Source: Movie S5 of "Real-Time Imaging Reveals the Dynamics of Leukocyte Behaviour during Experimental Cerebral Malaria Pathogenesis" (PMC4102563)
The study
The authors use 2-photon intravital microscopy through a cranial window in anaesthetised mice infected with Plasmodium berghei ANKA, to follow leukocytes in surface (pial) brain vessels during experimental cerebral malaria.

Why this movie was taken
It is one of a set using injected antibodies (isotype control, anti-Ly6C, anti-Ly6G) to identify the GFP+ cells. The mouse is an infected MacGreen (c-fms-GFP) reporter with neurological signs; in the circulation GFP (green) is mainly in monocytes and granulocytes, and perivascular myeloid cells can also be green. Alexa647 anti-Ly6C, given i.v. 1 hour before imaging, is red, or orange where it overlaps green. Ly6C can be carried by monocytes and granulocytes. Blue is second harmonic signal from collagen fibres. White lines outline vessels. Single x–y plane; scale bar 100 µm. The printed clock runs 0 to 11.8 s (about 0.1 s per frame), but the paper states 1 frame per second, so true timing is uncertain.

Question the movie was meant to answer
Do GFP+ leukocytes in the brain vessels label for Ly6C, and which ones, moving or stationary?

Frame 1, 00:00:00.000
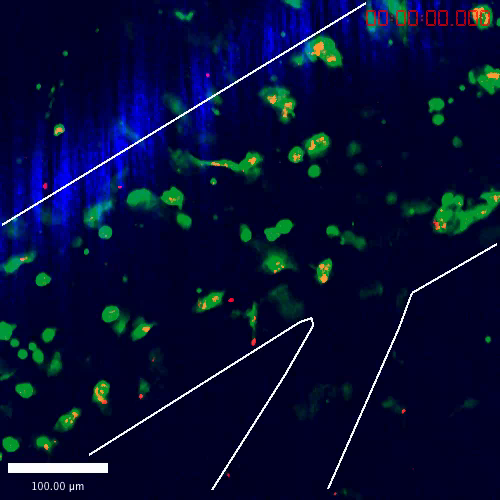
This is a large surface vessel of the brain, roughly 240 µm across, joined by a branch, in a mouse already showing neurological signs of cerebral malaria. Collagen fibres, seen by second harmonic signal, lie along one flank. Normally most circulating leukocytes pass such vessels in the flow. Inflamed endothelium instead captures them through selectins, then holds them by integrins binding ligands such as ICAM-1. The c-fms reporter marks mainly monocytes and granulocytes but does not separate them. The intravenous anti-Ly6C asks which of these cells carry Ly6C, and the movie will show whether they stay or move.

The main vessel is already loaded with GFP+ cells, some single and rounded, others elongated or clumped, while the branch holds only a few faint ones. This fits heavy accumulation on the wall, though one frame cannot prove arrest. Many larger or irregular cells carry Ly6C label; many compact round ones show little or none. The label sits in patches, probably antibody clustered on the surface or internalised during the hour since injection. Ly6C spots without GFP could be fragments, other Ly6C-bearing cells or antibody aggregates. A labelled cell beyond the outline may be perivascular or in another vessel. Because granulocytes also carry Ly6C, label alone does not identify monocytes.

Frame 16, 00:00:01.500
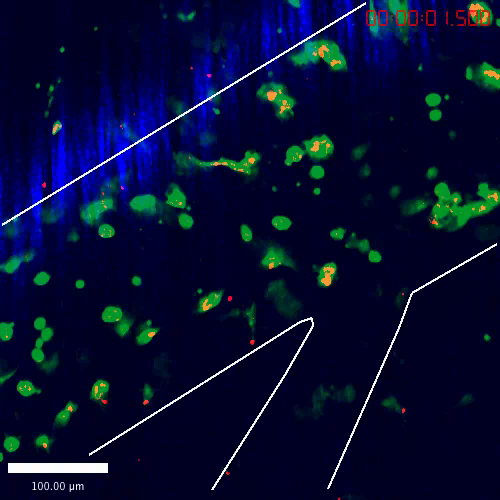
The vessel wall is holding one set of leukocytes while others travel past, and the branch is already delivering cells into the main vessel. Most large Ly6C-labelled cells, including the stretched cell and those near the branch point, keep their places, which supports firm arrest, probably through integrins. Several compact round cells with little or no steady Ly6C label also stay, so arrest is not confined to labelled cells.

A full-sized round GFP+ cell without steady label comes out of the branch mouth, turns downstream and passes along an elongated cell, covering almost 100 µm at mostly 6 to 16 µm per frame. This inflow suggests a venous confluence. In mid-vessel, another round cell parts from a stationary one and covers about 120 µm. It drops from 13 to 19 µm per frame to 3 to 7 while touching an arrested cell, then regains about 10, as expected if contact adds drag or brief bonds.

Small GFP+ bodies, perhaps fragments, drift more slowly, one skirting a round cell by the collagen-lined wall at about 4 µm per frame. With timing uncertain tenfold, rolling on selectins and looser drift both remain possible. Several Ly6C spots without GFP stay put, which argues against freely circulating antibody aggregates.

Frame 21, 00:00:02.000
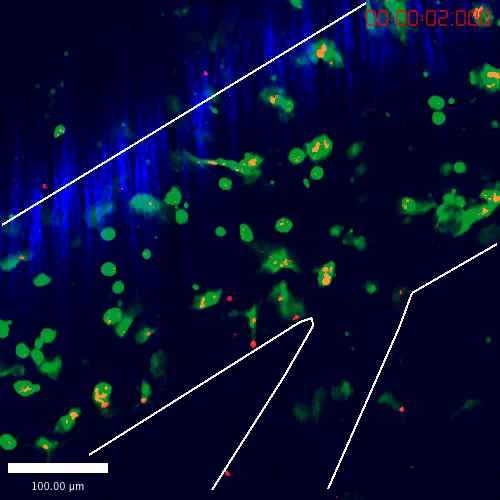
The flow is carrying round GFP+ cells along the wall while the Ly6C-bearing cells hold on. Two small round cells in mid-vessel advance about 70 and 100 µm along its axis. A third separates from the stationary cells by the collagen-lined wall, and one from the chain near the opposite wall appears to peel off and join the procession. Another cell leaves the branch mouth and rises into the main vessel, about 45 µm in four frames, so the branch is still delivering leukocytes. In the main vessel all head the same way, past cells that stay put, as expected of flow-driven cells rather than self-propelled crawlers.

Their pace is uneven, mostly 8 to 20 µm per frame with some steps near 30. At one frame per second this suits rolling, with selectin bonds forming and breaking; by the printed clock it would be fast for rolling and suggest looser contact.

The travellers carry at most passing Ly6C flecks. The stretched cell and large labelled cells remain, so arrest still looks firm. Patches dim in several arrested cells on the collagen-lined flank while cells near the branch point brighten, so the focal plane is shifting and label is not being lost.

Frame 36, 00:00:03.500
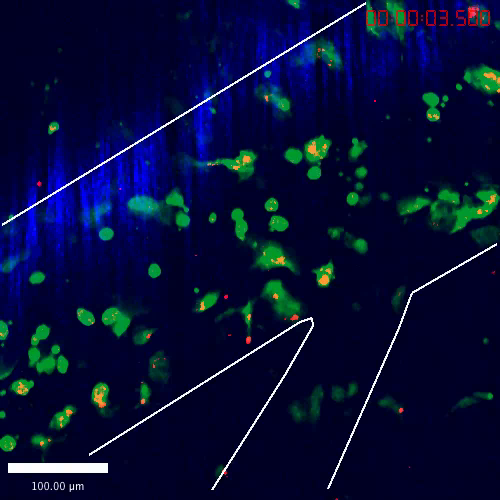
The vessel keeps passing GFP+ cells along its wall, and they move in starts and stops, so local contacts appear to matter as well as flow. A round cell in mid-vessel travels about 140 µm, averaging 9 µm per frame, and ends beside a stationary oval cell. A smaller one covers about 75 µm. A newcomer peels off the upstream chain near the opposite wall and varies from 4 to 31 µm per frame, fastest as it goes by an arrested pair. Such switching fits adhesive bonds that form and break, although changing distance from the wall would also alter speed.

Another traveller slows to about 7 µm per frame as it meets the stationary pair by the collagen-lined wall. In the next frame it is gone and a similar cell lies about 55 µm downstream, probably the same one released, so contact does not guarantee capture. The branch sends at least one more round cell up into the main vessel.

Flecks of Ly6C appear and vanish on some travellers and on some stationary round cells. This leaves room for low Ly6C, though near-threshold noise would look similar. At the end, a round cell with several distinct Ly6C patches has left the upstream chain and is moving. The heavily labelled cells in focus still hold; over seconds, none visibly crawls or crosses the wall.

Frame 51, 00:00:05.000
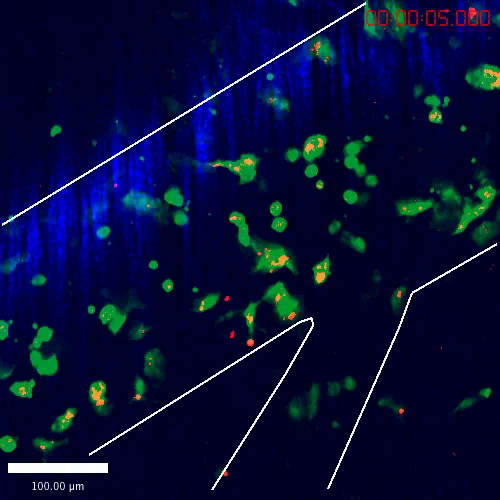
The vessel wall lets a clearly Ly6C-bearing leukocyte travel among the others. A round GFP+ cell with label patches in nearly every view approaches the stationary pair in mid-vessel. It slips past them at as little as 3 to 4 µm per frame, speeds up to 10 to 16, and then probably jumps about 40 µm within one frame. It slows again to 7 or 8 and ends touching the oval cell of a stretched group upstream of the branch point, roughly 170 µm from its start.

That stop-and-go pace fits transient tethering, to the wall or to the arrested cells, followed by release, and the single long step would be a stretch carried by the flow. Simple obstruction could also slow it. Ly6C therefore does not separate moving from held cells, and by this label alone the traveller could be a monocyte or a granulocyte.

Other round cells follow the same path with faint or no label. The branch meanwhile delivers another faint round cell, which climbs about 70 µm toward and into the main vessel at about 8 µm per frame. The large, strongly labelled cells still hold, consistent with firm adhesion.

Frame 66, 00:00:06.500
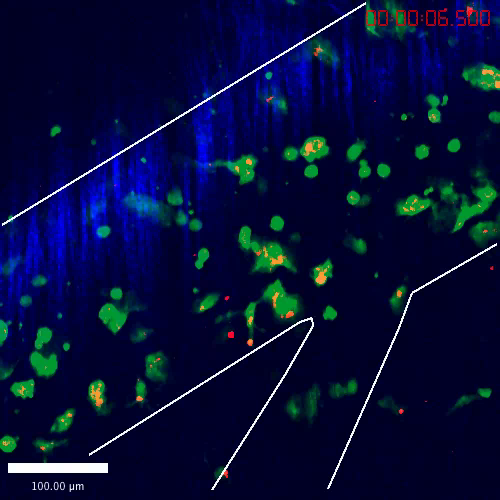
The arrested leukocytes are probably acting as temporary obstacles or stepping stones for cells travelling along the wall. A round GFP+ cell without clear Ly6C label enters beside the collagen-lined flank at 15 to 20 µm per frame. It slows to about 7 as it nears the stationary pair, touches it, then moves on downstream, roughly 150 µm from its start; a swap with one of the pair cannot be excluded. Brief contact with those cells, denser adhesive ligand on the endothelium beneath, or slower flow around them could each cause that braking.

In mid-vessel a faster cell catches a slower one and they end touching, so clusters can form by simple catch-up. The Ly6C-bearing traveller leaves the oval cell after about one frame and drifts about 35 µm downstream. It then stays beside the next stationary round cell for about four frames before it too is lost, so its holds are short.

The large, heavily Ly6C-labelled cells near the branch point still stay. An unlabelled round cell appears just inside the branch mouth and one frame later sits about 17 µm nearer the main vessel, as expected of inflow from the branch.

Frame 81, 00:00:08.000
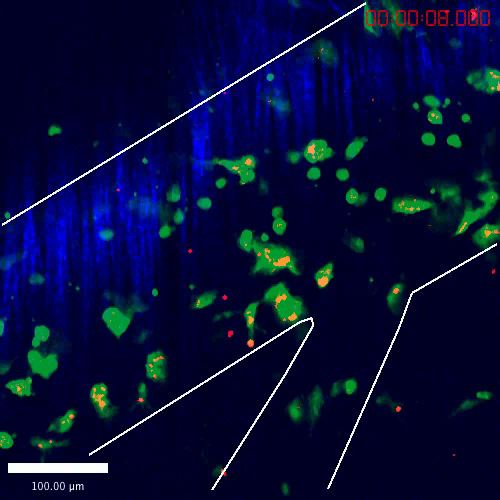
The vessel slows cells repeatedly along its collagen-lined flank. Two round GFP+ cells without clear Ly6C label enter one behind the other at about 20 µm per frame, and both slow to roughly 9. The first slows beside the solitary stationary cell, reaches the stationary pair, then probably resumes about 20 µm per frame beyond it. The second slows without visibly touching the solitary cell and ends beside the pair. A third cell speeds up from about 9 to 14 as it leaves. Braking without visible contact shows that arrested cells need not be touched; an endothelial patch richer in adhesion molecules or slower local flow could do the same.

In mid-vessel, a traveller covers about 150 µm at 13 to 18 µm per frame. The two cells that touched after catching up soon part, so that contact formed no lasting cluster. The round cell at the branch mouth creeps another 10 to 15 µm toward the main vessel at 2 to 5 µm per frame, then leaves the imaged plane between frames. The large Ly6C-bearing cells near the branch point remain arrested, while cells on the flank keep fading as the focal plane shifts.

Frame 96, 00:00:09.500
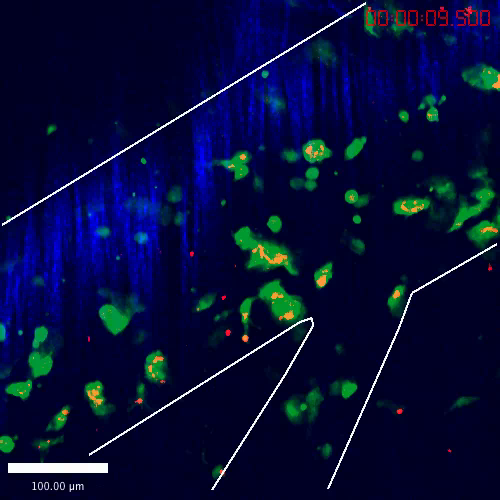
The vessel wall keeps slowing and releasing cells along the collagen-lined flank, now seen in successive travellers. The round GFP+ cell that had reached the stationary pair creeps past it, seems to touch the nearer member, is carried about 18 µm in a frame as it comes free, then goes on at 6 to 10. A newcomer without clear Ly6C label enters at about 20 µm per frame, passes the solitary cell at about 16, and falls to 6 to 8 between it and the pair, before touching either. Repeated slowing along one stretch fits a fixed local cause, such as denser adhesive ligand or slower flow, while slow contact at the pair suggests that arrested cells add drag of their own.

In mid-vessel, a small GFP+ body, perhaps a fragment, changes pace and disappears beside a large Ly6C-bearing cell; capture is unproven.

The strongly labelled cells near the branch point still hold, and their label looks stronger as they come into focus. Small round cells climb the branch toward the main vessel, at about 5 to 10 µm per frame where they can be followed, and one is seen at the mouth, so inflow from the branch continues.

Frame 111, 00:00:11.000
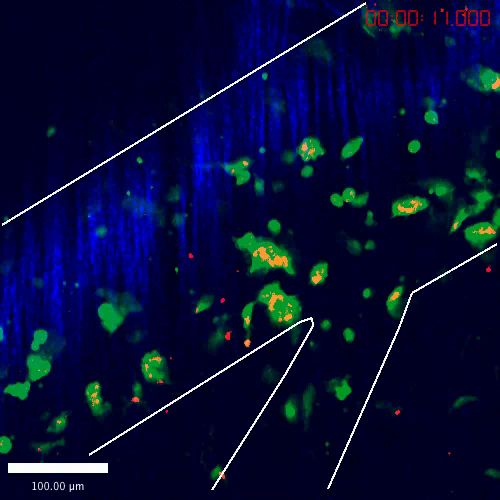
The vessel wall brakes and releases travellers at more than one site, so the collagen-lined flank is not uniquely sticky. A round GFP+ cell touching the stationary pair there is released and, two frames later, probably lies about 50 µm downstream. It then slows to 4 to 9 µm per frame as it nears the stretched Ly6C-bearing cell and is lost beside it.

Further upstream, another round cell comes in at 20 to 25 µm per frame, slows to about 5 over a large arrested cell with little Ly6C label, then probably leaps about 65 µm in one frame. It appears labelled for a single frame, exactly where a Ly6C spot without GFP stays put, so that label is probably overlap. It slows again to 7 or 8 over the oval cell of the stretched group and is next seen touching a round cell beyond. Slow contact followed by long steps favours brief bonds or drag at arrested cells, broken by flow, though sticky endothelium beneath them could act alike.

The branch is clearly delivering cells: several round ones climb it in sequence at about 4 to 10 µm per frame, and some enter the main vessel and turn downstream, as in a venous tributary. The strongly labelled cells in focus remain arrested, while these travellers show no clear label of their own.

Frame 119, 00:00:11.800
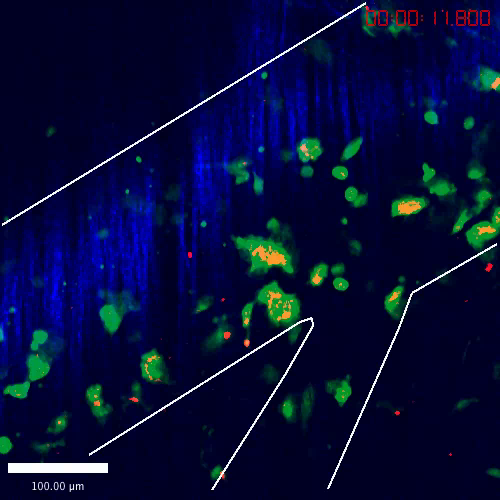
The branch is still feeding leukocytes into the main vessel, which supports a venous confluence. Two round GFP+ cells at the branch mouth move up one behind the other at roughly 6 to 10 µm per frame and end in the main vessel, about 50 µm on, beside an arrested Ly6C-bearing cell. Small steps between frames make their identity fairly secure.

The arrested layer still exchanges loosely held members. A three-cell cluster in mid-vessel is reduced to two, so at least one cell has left, and a round cell with a Ly6C fleck is now nearby. Farther downstream, a traveller without clear label covers about 60 µm past a stationary round cell and is not captured.

The strongly Ly6C-labelled cells near the branch point hold to the end, as expected of integrin-mediated arrest; those on the collagen-lined flank have faded out of focus, so their hold cannot be judged. Label in the cells that stay in view is now stronger than before, which shows how far focus decides who looks labelled. So some GFP+ cells do carry Ly6C, mostly large stationary ones, but label neither predicts arrest fully nor separates monocytes from granulocytes. No crossing of the wall was seen.

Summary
An inflamed pial vessel, probably a venous confluence, holds many leukocytes on its wall while flow carries others past and a branch delivers more. At 0 s it is already loaded with GFP+ cells, many of the larger ones bearing Ly6C. From the first frames to 11.8 s, round cells rise out of the branch and turn downstream. Travellers move in starts and stops: they slow to a few µm per frame beside arrested cells, then step tens of µm, as expected of brief selectin-type tethers, although the uncertain timing leaves true speed open tenfold. In this model brain ICAM-1 rises about tenfold and P-selectin about twofold (PMC3118350). At about 3.5 to 5.7 s a clearly Ly6C-bearing cell also travels.

Large labelled cells near the branch point hold to the end, as expected of integrin-mediated arrest. The focal plane drifts steadily: cells on the collagen-lined flank fade, while those near the branch point gain GFP and Ly6C signal. No wall crossing was seen.

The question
Largely answered. Some GFP+ leukocytes label for Ly6C, mostly stationary ones. In sampled frames, label covers over 2% of the area in about 80% of large stationary outlines, a third of small stationary ones and a tenth of small moving ones. So Ly6C leans toward held cells even at matched size, but one clear traveller shows it is not restricted to them. Label rises several-fold as cells come into focus, and weak label on moving cells could be missed, so "negative" is unsafe.

The isotype movie of comparable brain vessels shows no antibody signal, so general Fc binding or uptake is an unlikely explanation, if display settings match. Ly6C alone cannot distinguish monocytes, because granulocytes in the authors' skin movie also label. Their anti-Ly6G marks skin granulocytes but no GFP+ cell in the infected-brain movie, which favours monocytes, in other mice than this one. In flow cytometry of such brains, inflammatory monocytes are Ly6C-high and Ly6G-negative, while neutrophils, also present, are Ly6C-intermediate and Ly6G-positive (PMC4401438).

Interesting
1. Travellers slow beside arrested cells, then leap, one about 65 µm in a single frame (0–11 s). Arrested leukocytes may add drag or offer adhesive contacts, or the endothelium beneath may be stickier. The slowing is fairly sure, the cause unsure. Test with timed high-speed tracking, flow tracers, ICAM-1 labelling and selectin or integrin blockade.

2. A Ly6C spot persists outside the outlined vessels at the end of a faint GFP+ process (0–11.8 s). Antibody may have leaked and been taken up by a perivascular cell, or the cell may lie in or reach an unoutlined vessel. The spot is clear, its meaning speculative. Test with a fluorescent dextran, isotype antibody in the same vessel and a z-stack with vessel-wall staining.

3. Label forms patches or crescents in large cells, including one that comes into focus near the wall (6.5–11.8 s). It may be clustered or internalised antibody; the pattern is clear, the location unknown. Test with short and long antibody exposure, surface quenching and Fab fragments.

